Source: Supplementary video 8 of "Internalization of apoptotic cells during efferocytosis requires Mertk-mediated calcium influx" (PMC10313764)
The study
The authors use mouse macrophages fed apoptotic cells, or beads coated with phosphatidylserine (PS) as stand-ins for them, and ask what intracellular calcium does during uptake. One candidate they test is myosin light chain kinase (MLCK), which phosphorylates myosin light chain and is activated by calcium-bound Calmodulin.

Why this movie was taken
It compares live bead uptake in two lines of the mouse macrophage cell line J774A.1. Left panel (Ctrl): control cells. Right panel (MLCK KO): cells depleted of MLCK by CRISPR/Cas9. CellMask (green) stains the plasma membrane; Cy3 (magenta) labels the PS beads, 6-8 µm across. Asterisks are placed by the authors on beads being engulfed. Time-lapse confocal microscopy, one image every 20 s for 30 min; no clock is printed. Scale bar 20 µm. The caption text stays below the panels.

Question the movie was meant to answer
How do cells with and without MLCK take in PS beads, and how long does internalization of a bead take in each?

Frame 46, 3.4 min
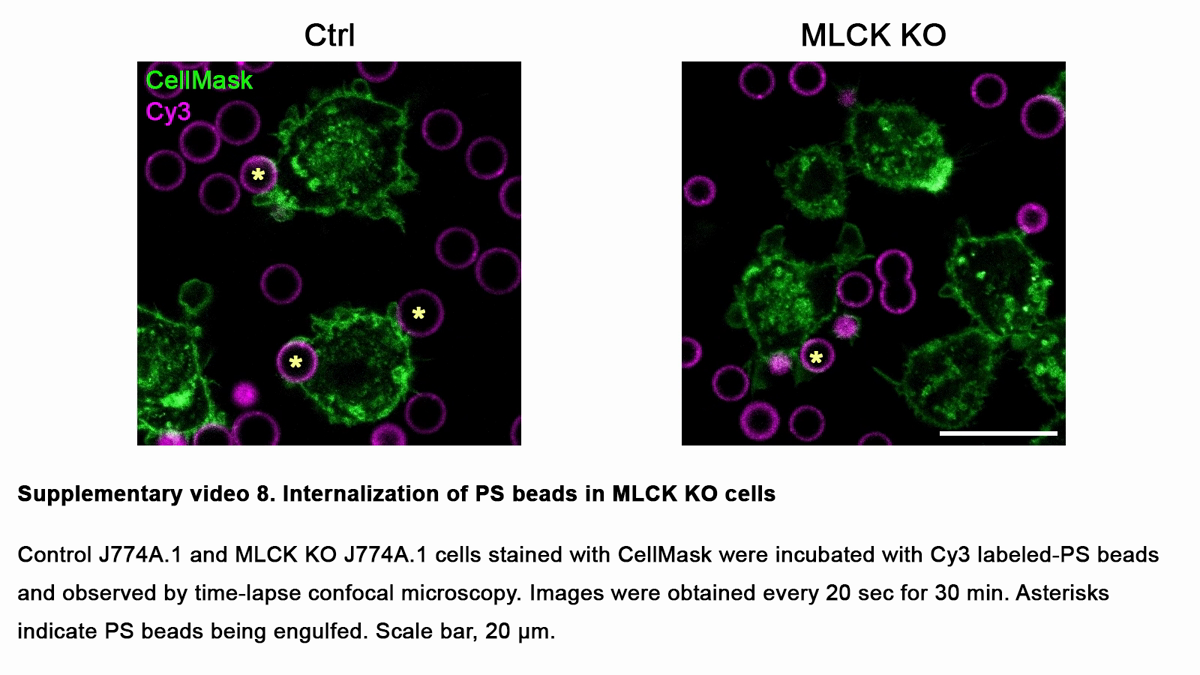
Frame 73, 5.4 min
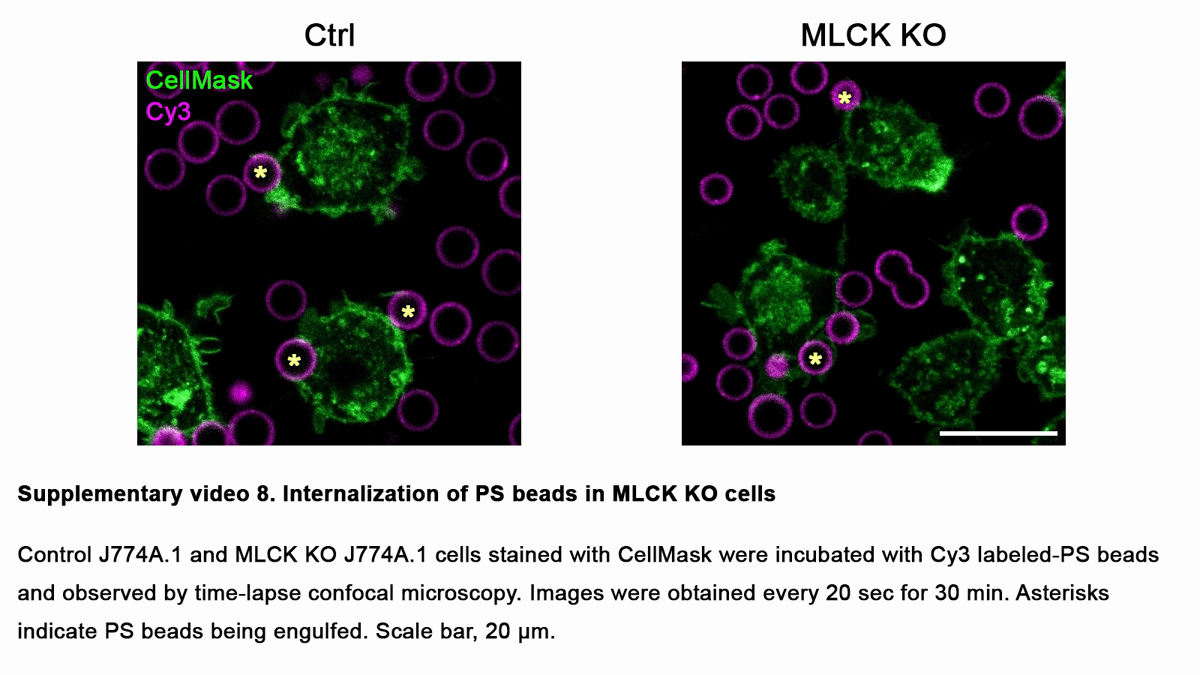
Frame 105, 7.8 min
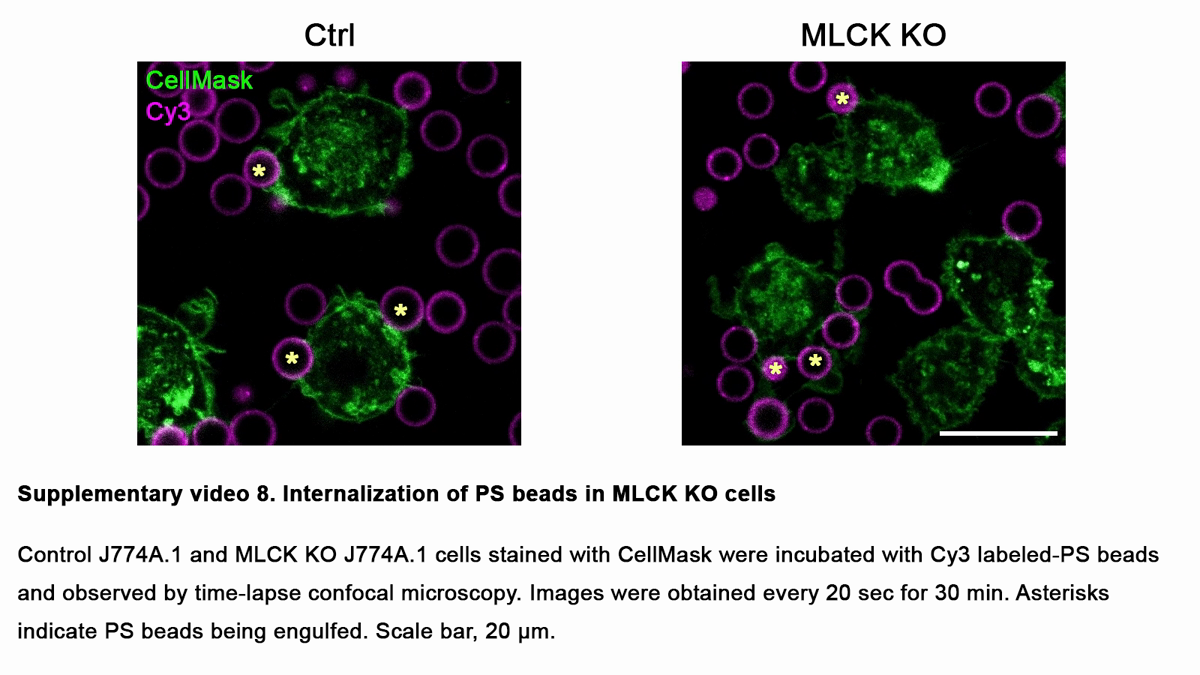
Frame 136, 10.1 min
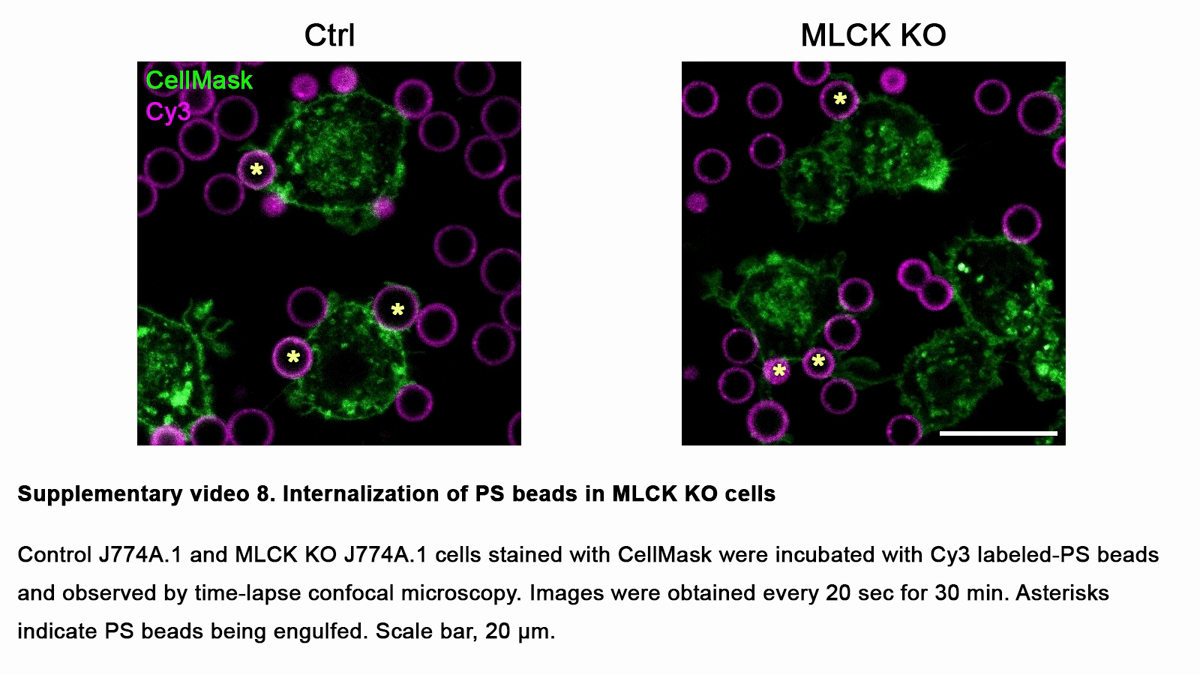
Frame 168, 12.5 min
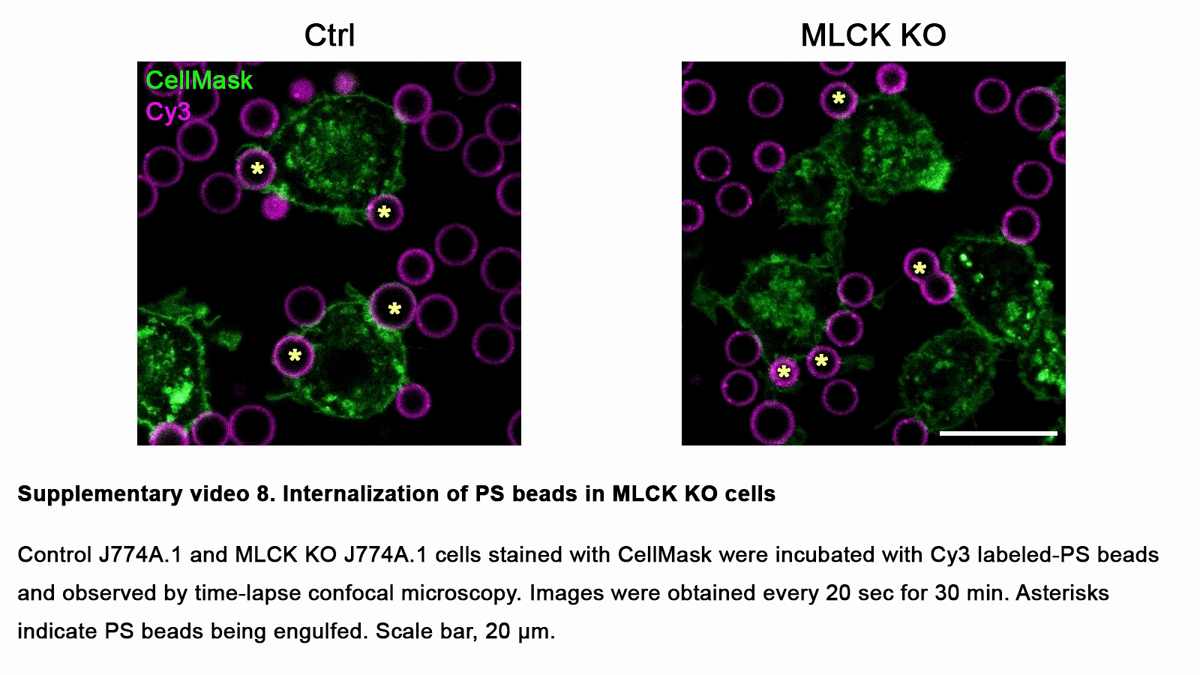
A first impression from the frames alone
A knockout cup forms quickly, reopens into a loose sheet, and is rebuilt minutes later. Seen: membrane surrounds most of the bead by about 4.7 min, then balloons off it from about 6 min. It is largely gone by about 11 min, returns at about 18-21 min, and the asterisk then goes. Inference: MLCK-driven contraction may act as a ratchet that keeps a cup tight, so its loss would produce repeated attempts rather than one slow attempt. The delay would then be the cost of failed cycles. A control fold was also lost and rebuilt (about 5-10 min), so reversal is not unique to the knockout; its extent or frequency may be what differs. Only one knockout bead shows this clearly.

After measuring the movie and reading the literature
Engulfing membrane lets go, then wraps again
One macrophage lacking the kinase MLCK nearly wrapped a bead, let most of the wrap go and rebuilt it over about 15 minutes, but a normal cell in the same movie did the same to a lesser degree, and such retracting and returning wraps are already described in other macrophages.

What could not be tested comes first. There is one optical plane and one KO movie, so neither cup closure in 3D nor any role of MLCK in reopening can be tested here.

A macrophage eats a bead by drawing a thin membrane sheet around it and sealing the sheet on the far side. The first reader saw a cell without MLCK surround its bead, let go and try again, and proposed that MLCK-driven contraction is the ratchet that stops a cup slipping.

The sighting is real, for one bead. Its rim was fully covered in the plane at 4.7 min, 22% covered at 11.0 min and 94% covered at 19.7 min, at several thresholds. Its ring kept its size and the panel did not dim. The pictures show the sheet swelling off the outer side into a flap. The authors' asterisk goes at about 20.8 min, yet the bead remains at the cell edge and leaves the plane, so uptake is not shown.

The ratchet reading is not supported, though not refuted. Among beads that became at least 85% covered, 1 of 3 in the knockout and 1 of 8 in the control lost and regained cover. The control bead went from full cover at 2.0 min to 61% at 7.3 min and back by 9.7 min. The knockout loss was deeper and longer, and that points towards the ratchet, but it is one bead against one. In video 7, 2 of 18 control beads did likewise, though they also changed height; W-7 and ML-7 gave 0 of 1 each. Videos 4 and 5 gave no convincing case, which counts against reversal being common in normal cells. The two largest hits in video 4 were a dimming artefact.

The source paper prints this bead in Fig. 4G and one time per bead in Fig. 4H. Its scheme in Supplementary Fig. 3C is one-way, and Supplementary Fig. 4 shows similar binding and F-actin in knockout and control. I found no mention of reopening in the passages read. It is described elsewhere: in mouse macrophages imaged in 3D, ruffles retract and reappear even around almost enclosed particles (PMC7948798).

I conclude that this is ordinary retraction of an unsealed ruffle (about 75%). A deeper or longer reversal caused by MLCK loss remains possible (about 10%) and needs z-stacks of many cups in both lines, with rescue.

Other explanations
1. MLCK contraction is a ratchet, and its loss makes cups slip and repeat (about 10%). For: 1 of 3 KO against 1 of 8 control beads, with deeper, longer loss; a second bead on the same KO cell was partly wrapped and released; published MRCK inactivation leaves elongated, misaligned pseudopods. Against: reversal in control; W-7 and ML-7 0 of 1 each, too few to test; 26 of 39 tracked KO beads peaked at partial cover (0.25-0.85), which fits slow extension or stalling at least as well. Not refuted, only untested.
2. The cup stayed closed above or below the plane (about 12%). For: single plane; bead later moves in height. Against: ring radius steady during the loss and the detached membrane is visible as a flap.
3. Brightness, bleaching or threshold artefact (below 3%). Thresholds 12-30 agree and the panel is steady. This did fool the method in video 4.
4. Crowding: neighbouring beads on the same edge draw membrane away. They are present; this cannot be separated and may add to the best explanation.

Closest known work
PMC7948798 (opened by passages), nearest: mouse peritoneal macrophages in 3D; extended ruffles could retract and reappear during FcγR and CR3 uptake even when particles were almost completely enclosed, and one particle was not ingested because the protrusion retracted. Same: loss and return of a nearly complete wrap. Differs: opsonized red cells, no MLCK loss. Left as new: only one example with a PS bead in an MLCK KO cell.
PMC8585483 (opened by passages): myosin-II contributes to late cup closure; stalling beyond 90% engulfment on myosin-II inhibition; failed attempts and sudden release with soft targets. Differs: deformable IgG targets, no loosening and rebuilding in the passages read.
PMC9485704 (opened by passages): MRCK inactivation in retinal pigment epithelium leaves elongated pseudopods that fail to encircle the particle. Differs: other kinase and cell type.
PMC6425032 (opened by passages): stalled actin waves without myosin 1e/f in frustrated phagocytosis.
PMC10313764 (source): delay only.

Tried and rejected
Video 4 BAPTA panel: two large hits (drops 0.86 and 0.94) rejected because the troughs fall at 14.0 min, when the whole panel dims to about half (red 20 to 10). Video 4's smaller hits, inspected afterwards: two control beads first appear or sit as partly covered rings and show no clear unwrapping, one track combines neighbouring beads, and the BAPTA bead goes from disc to ring, so its height changes; none counted. Video 5: 2 drops without adequate regain, not counted. First combined scan gave no output; rerun in parts. Free-rim green baseline had too few pixels. The hand-seeded track of the second KO bead is unreliable before about 6 min. A third control hit in video 7 (drop 0.31, regain 0.28) falls below the regain cut-off; a fourth (0.40 regained by 5.4 min) starts at the first image and was not inspected.

